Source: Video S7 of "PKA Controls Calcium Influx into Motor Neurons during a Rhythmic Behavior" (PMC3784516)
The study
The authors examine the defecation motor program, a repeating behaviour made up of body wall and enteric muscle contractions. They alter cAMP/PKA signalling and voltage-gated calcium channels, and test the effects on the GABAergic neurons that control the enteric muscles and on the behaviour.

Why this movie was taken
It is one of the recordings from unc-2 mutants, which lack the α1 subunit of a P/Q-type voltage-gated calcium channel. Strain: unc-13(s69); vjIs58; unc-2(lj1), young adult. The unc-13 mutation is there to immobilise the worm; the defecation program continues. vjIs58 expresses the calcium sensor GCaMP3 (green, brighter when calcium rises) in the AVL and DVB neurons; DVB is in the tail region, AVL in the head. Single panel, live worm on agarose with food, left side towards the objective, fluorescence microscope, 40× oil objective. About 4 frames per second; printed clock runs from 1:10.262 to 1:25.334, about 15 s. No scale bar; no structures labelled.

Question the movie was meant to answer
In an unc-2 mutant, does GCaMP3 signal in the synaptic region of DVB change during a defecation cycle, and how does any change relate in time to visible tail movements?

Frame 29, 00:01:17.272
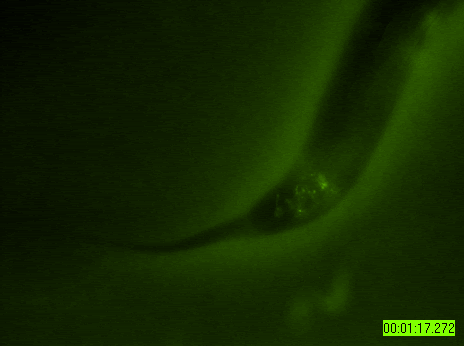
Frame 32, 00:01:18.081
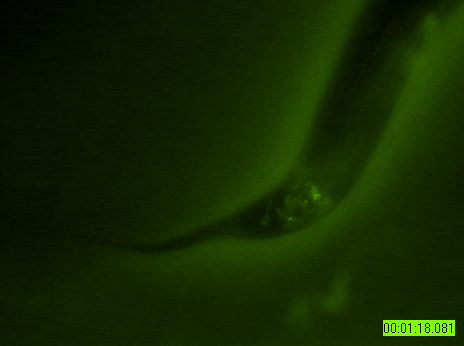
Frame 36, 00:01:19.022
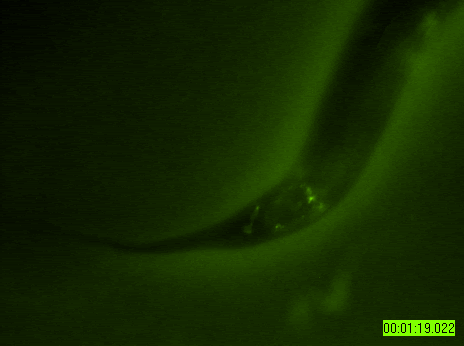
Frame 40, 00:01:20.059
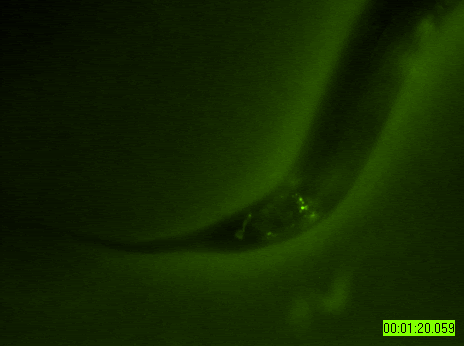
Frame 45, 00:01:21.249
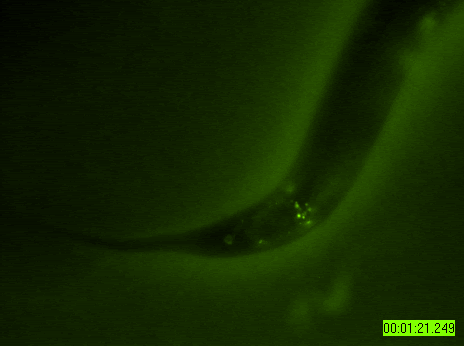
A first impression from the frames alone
DVB fires one compartment-restricted calcium transient without UNC-2. Seen: the process brightens abruptly around frames 34-35, is strongest near frames 37-38, and is nearly lost by frame 45, while the soma changes little. Material outside the worm stays equally sharp, so focus drift is a poor explanation. Established: UNC-2 is a presynaptic P/Q-type channel, and DVB calcium spikes drive enteric muscle contraction. Inference: another route, perhaps EGL-19, an intracellular store or a receptor-linked channel, can support a spike in the synaptic region. The near-silent soma suggests either that entry is local to the process or that the soma's larger volume dilutes it. Whether the spike is normal in size cannot be judged from one cycle.

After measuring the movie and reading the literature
Worm neuron still fires without its main channel
In a worm lacking a major nerve-ending calcium channel, the neuron that triggers defecation still shows a brief calcium flash in its fibre just before expulsion, which the authors already reported and plotted.

First, what could not be tested: whether calcium entry is truly confined to the process. That needs a calcium-insensitive red marker in DVB in several unc-2 worms, and these files have neither. The channel carrying the calcium is also untested here.

DVB drives the expulsion step of defecation. In this unc-2 worm its process brightens in one step between frames 34 and 35, peaks at 38 at about three times its just-prior level, and is back at baseline by about frame 46. A nearby gut granule dims slightly and outside material stays level. A dark patch, probably expelled material, appears at 37-38, after onset.

Some measurements count against a simple reading. The process signal doubles during tail pull-in without a spike, granules blur at frame 37, and the same kind of measure rises in aex-2 during pull-in. Motion therefore contributes to size. It does not explain the spike: the step comes before the blur, outlasts it with granules sharp, and nothing comparable follows relaxation in aex-2 or in the egl-19;unc-2 recording.

The transient occurs in 2 of 2 unc-2 cycles opened, but both are one animal. It also occurs in the wild-type and unc-25 movies. All five other movies behave as labelled.

The compartment claim is weaker. The soma rises about one third in both unc-2 cycles and stays up, so it is not silent; focus could explain it. In unc-25 it rises about 60%, peaking some three frames after the process. The authors say transients start in the synaptic region and often spread to the cell body. One worm of each genotype cannot show that UNC-2 affects this spread.

The source paper already reports the main finding: transients in all 40 unc-2 cycles, with UNC-2 setting size rather than being required. Figure 6 plots them, and the normal-cycle mean is close to the wild-type mean in Figure 5. The first reader's alternative routes are also addressed: removing EGL-19 too abolishes some transients and leaves others weak, and ectopic spikes persist under active PKA. The nearest later paper describes DVB action potentials, cites EGL-19 as the main DVB route, and supports coupling to AVL.

Verdict: the observation is confirmed, UNC-2 independence is right and already published, compartment restriction is unproven, and nothing established is new.

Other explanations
1. Process moves into focus as the tail relaxes. For: signal doubles in pull-in without a spike; granules blur at frame 37; sector signal also rises in aex-2 during pull-in (23 to 39). Against: one-frame step at 35, persistence with sharp granules, and no rise after relaxation in aex-2 or S10. About 4% as whole cause; probably adds to the size.
2. Calcium entry truly local, soma passive. For: process about threefold, soma about one third, in 2 of 2 unc-2 cycles from one worm. Against: soma does rise; in unc-25 it goes from about 65 to 103, peaking about 3 frames after the process. About 20%.
3. Loss of UNC-2 weakens spread to the soma. For: about 60% soma rise in unc-25 against about one third here. Against: one worm each, dim soma, different exposure and posture; the unc-2 soma rise starts as the tail relaxes and is sustained, so may be focus. About 7%.
4. Spike triggered through AVL by INX-1 gap junctions. Compatible with the best explanation; AVL is not in view, so untestable.

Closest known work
PMC3784516 (opened; the source): same movie, same finding and same conclusion. Left over: it does not measure soma against process in unc-2.
PMC9120479 (opened, passages): AVL and DVB fire all-or-none calcium spikes; DVB soma measured with an mCherry reference; cites earlier work for EGL-19 as the DVB route with minor help from other channels. The passages read give no soma-process comparison in unc-2. The INX-1 study it cites (Choi et al.) did not come up in my searches and was not opened.
Nothing established is left as new.

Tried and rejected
Focus drift, bleaching, repeated frames and clipping as full causes. Automatic tracking failed in wild type during pull-in and after about frame 44, in aex-2 at about 17-23 and in unc-25 at about 21-29. Re-seeding fixed unc-25 and aex-2 but wild type only in part, so no wild-type soma claim is made. S8 frames 14-19 mis-track and were not used. S7 and S8 peaks (35 and 17) fit the authors' weak spike, but rises over the just-prior plateau are alike (3.2 and 3.5 times), which goes against reading size from my measure; no size claim is made.

